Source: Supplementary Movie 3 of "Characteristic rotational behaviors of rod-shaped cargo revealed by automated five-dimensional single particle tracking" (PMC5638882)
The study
The authors develop a microscopy method that follows both the position and the orientation of single gold nanorods in live cells. They use it on transferrin-coated nanorods interacting with A549 human lung cancer cells, which can take them up.

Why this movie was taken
It is one of several clips following a single nanorod on one A549 cell (transfected to express EYFP-clathrin, a fluorescent coat protein). This clip is from a later time after landing on the membrane than Supplementary Movie 2. It appears to be ordinary single-image differential interference contrast (DIC), in greyscale, without fluorescence. A nanorod (most experiments used 40 × 80 nm) appears as a diffraction-limited spot with bright and/or dark parts on grey; the balance of bright and dark depends on its orientation. In the paper's figure the tracked nanorod is on the left, directly beside a cell feature on the right that is not the probe; this appears to be the pair just below the centre. 150 frames; the interval is not stated for this clip (related recordings: about 32 frames per second). No clock or scale bar.

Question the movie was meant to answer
How, if at all, do the nanorod's position and orientation change on the membrane at this stage?

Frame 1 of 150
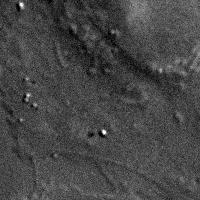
An A549 lung epithelial cell carries transferrin receptors on its plasma membrane, which normally bind iron-loaded transferrin and gather in clathrin-coated pits. AP2 links receptor tails to the clathrin coat, the membrane curves inward, and dynamin cuts the vesicle free. A transferrin-coated gold nanorod can exploit this route, but it is a large cargo for a pit and can bind several receptors at once. Each added bond should restrict the rod's sliding and turning, so its motion reports how firmly the membrane holds it: a rod on few, flexible tethers can rotate while staying in place, whereas one held by many receptors or wrapped by a pit should turn less.

Here the rod sits on a fairly smooth stretch of cell, beside a compact, high-contrast cell feature, possibly a granule or vesicle, that can serve as a local position reference. The rod shows almost entirely as a dark spot, consistent with its long axis lying closer to the polarization direction that gives dark contrast. One frame cannot show whether that orientation is held or momentary. Clathrin is not visible in DIC, so whether a coated pit lies beneath the rod is unknown. Coming changes in its bright-dark balance will report rotation, and displacement relative to its neighbour will report lateral movement.

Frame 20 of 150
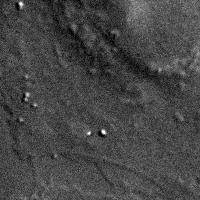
The rod has turned sharply while staying on its membrane site, so its tethers hold it in place without permanently locking its orientation. It deepens from a faint to a strong dark spot early on and stays dark in every frame through 17, about half a second if the related frame rate applies. It is then almost purely bright by frame 18 and remains so through 20. Its long axis therefore swung from near one polarization direction toward the other, a large change in azimuth, within a single frame interval of about 0.03 s.

A free rod this small would reorient in well under a millisecond and blur into mixed contrast. In other work, even a larger nanorod stuck to a liver-cell membrane turned freely only for about 10 ms before its rotation became caged (PMC8975244). A half-second dark phase therefore suggests restraint, and the abrupt flip suggests release rather than slow creep. Probably a few receptor bonds hold the rod in one pose until a bond lets go or the membrane beneath shifts. Its distance from the neighbouring feature changes only slightly, and because DIC offsets bright and dark images, a small slide cannot be excluded.

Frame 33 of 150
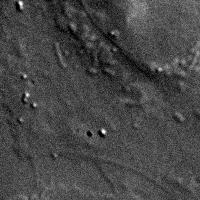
The rod swings back to its earlier kind of pose and settles there, so the bright view was a brief excursion within its tethering. Bright at frame 20, it shows weak mixed contrast at frame 22, as its long axis passes through intermediate angles or wobbles during the exposure. It is strongly dark by frame 24 and dark in every sampled view through frame 33. At the related frame rate, the turn takes roughly a tenth of a second and the dark phase lasts at least 0.3 s.

This return weakens my idea that losing a bond alone caused the first turn, since that need not restore the old pose. More probably, the surviving receptor tethers and local membrane shape favour one orientation, and thermal or membrane motion occasionally pushes the rod out of it. Dark contrast cannot prove the angle is identical. The rod keeps essentially the same spacing from its neighbour, so it stays anchored, with no sign of lateral travel.

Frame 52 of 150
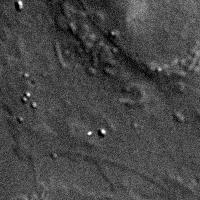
The rod is now turning repeatedly while held at one membrane spot, so its tethers restrict travel far more than rotation. It goes from dark at frame 33 through a weak view to bright at 35 and 36. Between 37 and 43 it flickers, with weak ring-like views broken by single dark frames at 38 and 42. It is bright at 43 and 44, dark from 45 to 50, mixed at 51 and bright at 52, all in about 0.6 s at the related frame rate. Several reversals take one or two frames, while the dark phase from 45 lasts nearly 0.2 s. The weak views fit an intermediate azimuth, a rod tilting up from the membrane, or fast wobble averaged within one exposure; DIC contrast alone cannot separate these.

These returns to bright correct my view that the rod had settled in a single favoured pose: it visits at least two kinds of orientation. Probably a few flexible receptor bonds act as a pivot, while extra contacts catch the rod, sometimes for less than a frame, and thermal or membrane motion frees it. Its spacing from the neighbouring feature hardly changes. Such freedom argues against tight wrapping by a pit at this moment, though a loosely fitting pit remains possible.

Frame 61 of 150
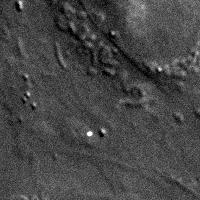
The rod keeps switching between two kinds of orientation at the same membrane site, so the tethering that lets it turn is still in place. Bright at frame 52, it is weak and mixed at 53, dark from 55 to 58, then bright at 59 and 61. The last reversal falls between consecutive frames, about 0.03 s at the related rate, whereas the dark pose lasts about 0.1 s or longer. Holding a pose and then flipping quickly fits transient contacts, probably extra receptor bonds or membrane pressing on the rod, that catch it and release it around a more lasting anchor.

The stronger, broader bright spot at 61 need not mean better alignment: the neighbour dims and cell structures elsewhere sharpen together, suggesting a shift in focal height. The rod's spacing from its neighbour barely changes, so there is still no sign of lateral travel or of tight wrapping that locks rotation.

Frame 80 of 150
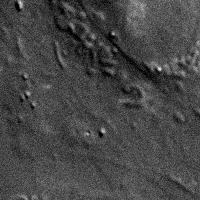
The membrane can hold the rod in its bright orientation too: it stays bright in every frame from 59 through 67, nearly 0.3 s at the related frame rate and the longest bright phase so far. This further weakens the idea of one preferred pose; probably different short-lived contacts catch the rod at different angles.

It then flips to the dark orientation in one frame, at 68, and stays dark through 72. From 73 it is less settled: mixed views at 73 to 76 give way to a dark frame at 77, a mixed one at 78, a brief bright one at 79, and a weak mixed view at 80. The neighbouring feature stays faint because focus has shifted, but it keeps its own bright-dark polarity, and the rod was strongly bright and then strongly dark at the same focus. Focus alone therefore cannot explain the reversal or the later flickering. Probably the rod has become less firmly held, tilting up, wobbling or passing through intermediate angles on flexible receptor tethers.

Its spacing from the neighbour changes only slightly, within what the DIC offset and small cell or stage shifts could produce. The anchor therefore persists, still without signs of tight wrapping.

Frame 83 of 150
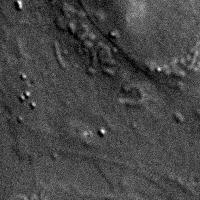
The rod is still turning at its membrane site. Weak and mixed at frame 80, it becomes compactly dark at 81, then faintly bright and diffuse at 82 and 83. If the related frame rate applies, each of the first two changes takes about 0.03 s. The dark pose is caught in only one frame, far shorter than the earlier dark phases, so whatever contact held it was probably brief, while a longer-lived receptor tether kept the rod in place.

The faint phase is weaker evidence for loosening. The neighbouring feature and the granules farther away gain contrast as the rod blurs, so a change of focus probably contributes, with the rod at a different height from them. Tilting or fast wobble on flexible tethers could still add to it. The rod's blurred outline makes its centre uncertain, but it stays beside its neighbour, with no clear lateral travel and no sign of a rotational lock.

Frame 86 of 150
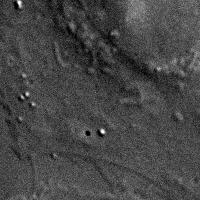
The rod snaps back into its dark orientation and is held there, so a contact has again caught it at the same membrane site. From faint and diffuse at frame 83, it is strongly and compactly dark by 84 and stays so through 86. At the related frame rate, the turn takes about 0.03 s and the dark pose lasts at least 0.06 s, longer than the single dark frame at 81.

My earlier note probably gave focus too much weight: at 84 the distant cell structures are still nearly as distinct as at 83, and they fade only gradually through 86, too slowly to explain the rod's abrupt change. Tilting or fast wobble on flexible receptor tethers now better explains the faint phase, with renewed binding or membrane pressure probably stopping it. The dark spot lies slightly closer to the neighbour than the faint bright patch did, a step the DIC offset could produce, so anchoring still seems intact.

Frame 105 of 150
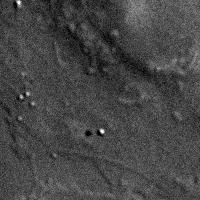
The rod makes another excursion from its dark orientation and comes back, so the tethering still lets it turn widely and then catches it again. It is dark at frames 86 and 89, weak and mixed at 92, strongly bright at 95, and dark again at 99, 102 and 105. At the related frame rate, the whole excursion fits within about 0.3 s, and the renewed dark phase lasts about 0.2 s in the sampled views.

The mixed view at 92 fits an intermediate azimuth, tilt or wobble as one contact loosens, probably before other contacts or the membrane hold the rod in the bright pose. The repeated dark phases suggest that local tether geometry favours that kind of pose without locking it.

At 105 the dark spot is broader and slightly nearer its neighbour than at 86, but its outline varies among the dark views, so this is not clear travel. The anchor persists, and nothing yet indicates tight wrapping.

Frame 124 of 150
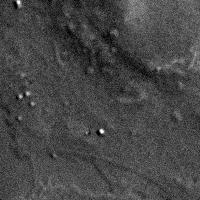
The rod now swings between its two kinds of pose faster than before at the same site, so late in the clip its tethers still act more like a pivot than a clamp. The dark hold breaks at frame 106: the rod is bright at 106 and 107, dark at 108 and faintly dark at 109. It is then bright from 110 to 113, weak and mostly bright at 114 and 115, and bright from 116 to 119. After a weak view at 120 it is dark for one frame at 121, bright at 122 and 123, and weakly mixed at 124. No pose lasts beyond about 0.13 s at the related frame rate, and several reversals take one frame. The bright pose takes up most of this stretch, which weakens my suggestion that tether geometry favours the dark one.

The neighbour keeps strong contrast throughout, so the weak views reflect the rod itself tilting, wobbling or passing through intermediate angles. At 124 its bright and dark halves straddle the place where the dark spot lay at 105, and its spacing from the neighbour is unchanged. Extra contacts are probably brief while one anchor lasts, with no sign of lateral travel or rotation-locking wrapping.

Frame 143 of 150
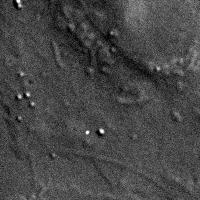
The rod now spends most of its time in the bright type of orientation but is not locked there, because it leaves the pose and returns to it at the same membrane site. Weak and mixed at frame 124, it is compactly dark at 125 and 126, faintly bright at 127, and strongly bright through 133. At 134 its centre turns dark inside a bright rim for one frame. It is bright again from 135 to 137, weak with a dark core at 138, and bright from 139 to 143. At the related frame rate the longest unbroken bright run here is about 0.2 s, shorter than the one from 59 to 67.

The quick returns suggest that several receptor bonds or the local membrane shape steer the rod back toward one kind of pose, while thermal or membrane motion still pulls it out for a frame at a time. Between 131 and 140 the bright spot is broad and often stretched sideways, then becomes compact by 143. Tilting, fast wobble or a change in the rod's height could contribute, although distant cell structures sharpen slightly by 143, so a small focus shift may play a part. The neighbour keeps its form at 134 and 138, so those interruptions belong to the rod. Its centre keeps its spacing from the neighbour. Anchoring persists, without the rotational lock that tight wrapping should give.

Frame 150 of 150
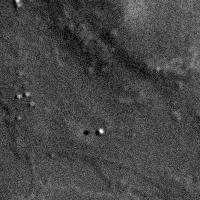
The rod leaves the bright orientation, turns to the dark one and is caught again at the same membrane site. Small but still bright at 143 and 144, it is dark but uneven at 145 and compactly dark from 146 to the end. At the related frame rate, the turn takes about 0.03 s and the dark pose then lasts nearly 0.2 s. The weakening at 144 and the uneven view at 145 suggest that the rod passes through intermediate angles or wobbles as a contact gives way. Distant structures stay distinct until they blur at 150, so focus does not explain the reversal.

The dark spot lies slightly to the side of the earlier bright one, in the same direction as the neighbour's dark half lies from its bright half, so DIC offset could account for the step. Up to the end of the clip, then, the rod stays confined but turns in steps with pauses, probably on a lasting receptor anchor with reversible extra contacts. The swing back to dark shows that the recent bias toward bright was reversible and so not the start of tight wrapping, and uptake is not seen.

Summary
A transferrin-coated nanorod on an A549 cell probably binds several transferrin receptors, whose number and flexibility set how freely it turns and slides. Over the clip (about 4.7 s, and all times below, if the related 32 frames per second applies) the rod stays on one small patch of membrane but keeps reorienting. It is dark until about 0.5 s, turns bright for a little over 0.1 s, is dark again until about 1 s, then switches repeatedly. Many flips take a single frame (0.03 s). Holds range from one frame to about 0.5 s (dark, frames 1–17), and the longest bright hold is nearly 0.3 s (frames 59–67). Weak or mixed views suggest tilting or wobble. A dark pose holds at the end.

Probably one lasting anchor acts as a pivot while extra contacts catch and release the rod. No tight wrapping or uptake is visible.

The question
The movie answers this largely: the rod keeps rotating but makes no clear translational movement. Orientation clearly changes: the rod is dark through frame 17, bright at 18, bright from 59 to 67, dark from 99 to 105, mostly bright from 127 to 144 with interruptions at 134 and 138, and dark again from 145. Its turning is wide, stepwise and reversible. Exact angles, tilt and rotation direction cannot be read from single-image DIC.

Position barely changes. The neighbour, the nuclear edge and the lower cell structures all shift together, so most of the rod's apparent shift is shared drift of the stage or cell. After removing it, the rod's dark views differ by about a quarter of a spot width between start and end, while its bright views from frames 35 to 144 show almost no net change. That is comparable with the view-to-view scatter, so it is not clear creep. In the earlier clip of the same cell (Supplementary Movie 2), the rod moves about three spot widths closer to the same neighbour, so real travel would be visible here. Clathrin involvement is not tested.

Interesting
First, the rod is mostly dark in the first third of the clip and more often bright in the last third, although it ends dark. Contacts beneath the anchor might be rearranging, so that a different pose becomes favoured. Confidence is moderate for the change and low for the cause, since one rod is shown. Longer recordings of many rods, with exact angles, would test it.

Second, one granule of a close pair to the rod's side separates steadily, the centre-to-centre distance growing about 1.8-fold between frames 1 and 150. Shared drift cannot explain it. It may be a vesicle carried by motors or cortical flow. I am fairly confident of the movement, not the mechanism; microtubule labelling and nocodazole would help.

Third, the rod's holds vary widely, and every hold before the last is released. In other work, a larger nanorod on a liver-cell membrane turned freely for about 10 ms and was then angularly caged (PMC8975244), so holds of 0.2 to 0.5 s suggest added restraint here. This might reflect changing numbers of receptor bonds rather than progress toward uptake. Confidence is moderate for the varied holds and low for the cause. Faster imaging, rods with fewer transferrins, competing free transferrin and simultaneous EYFP-clathrin imaging would separate bond number from pit wrapping.

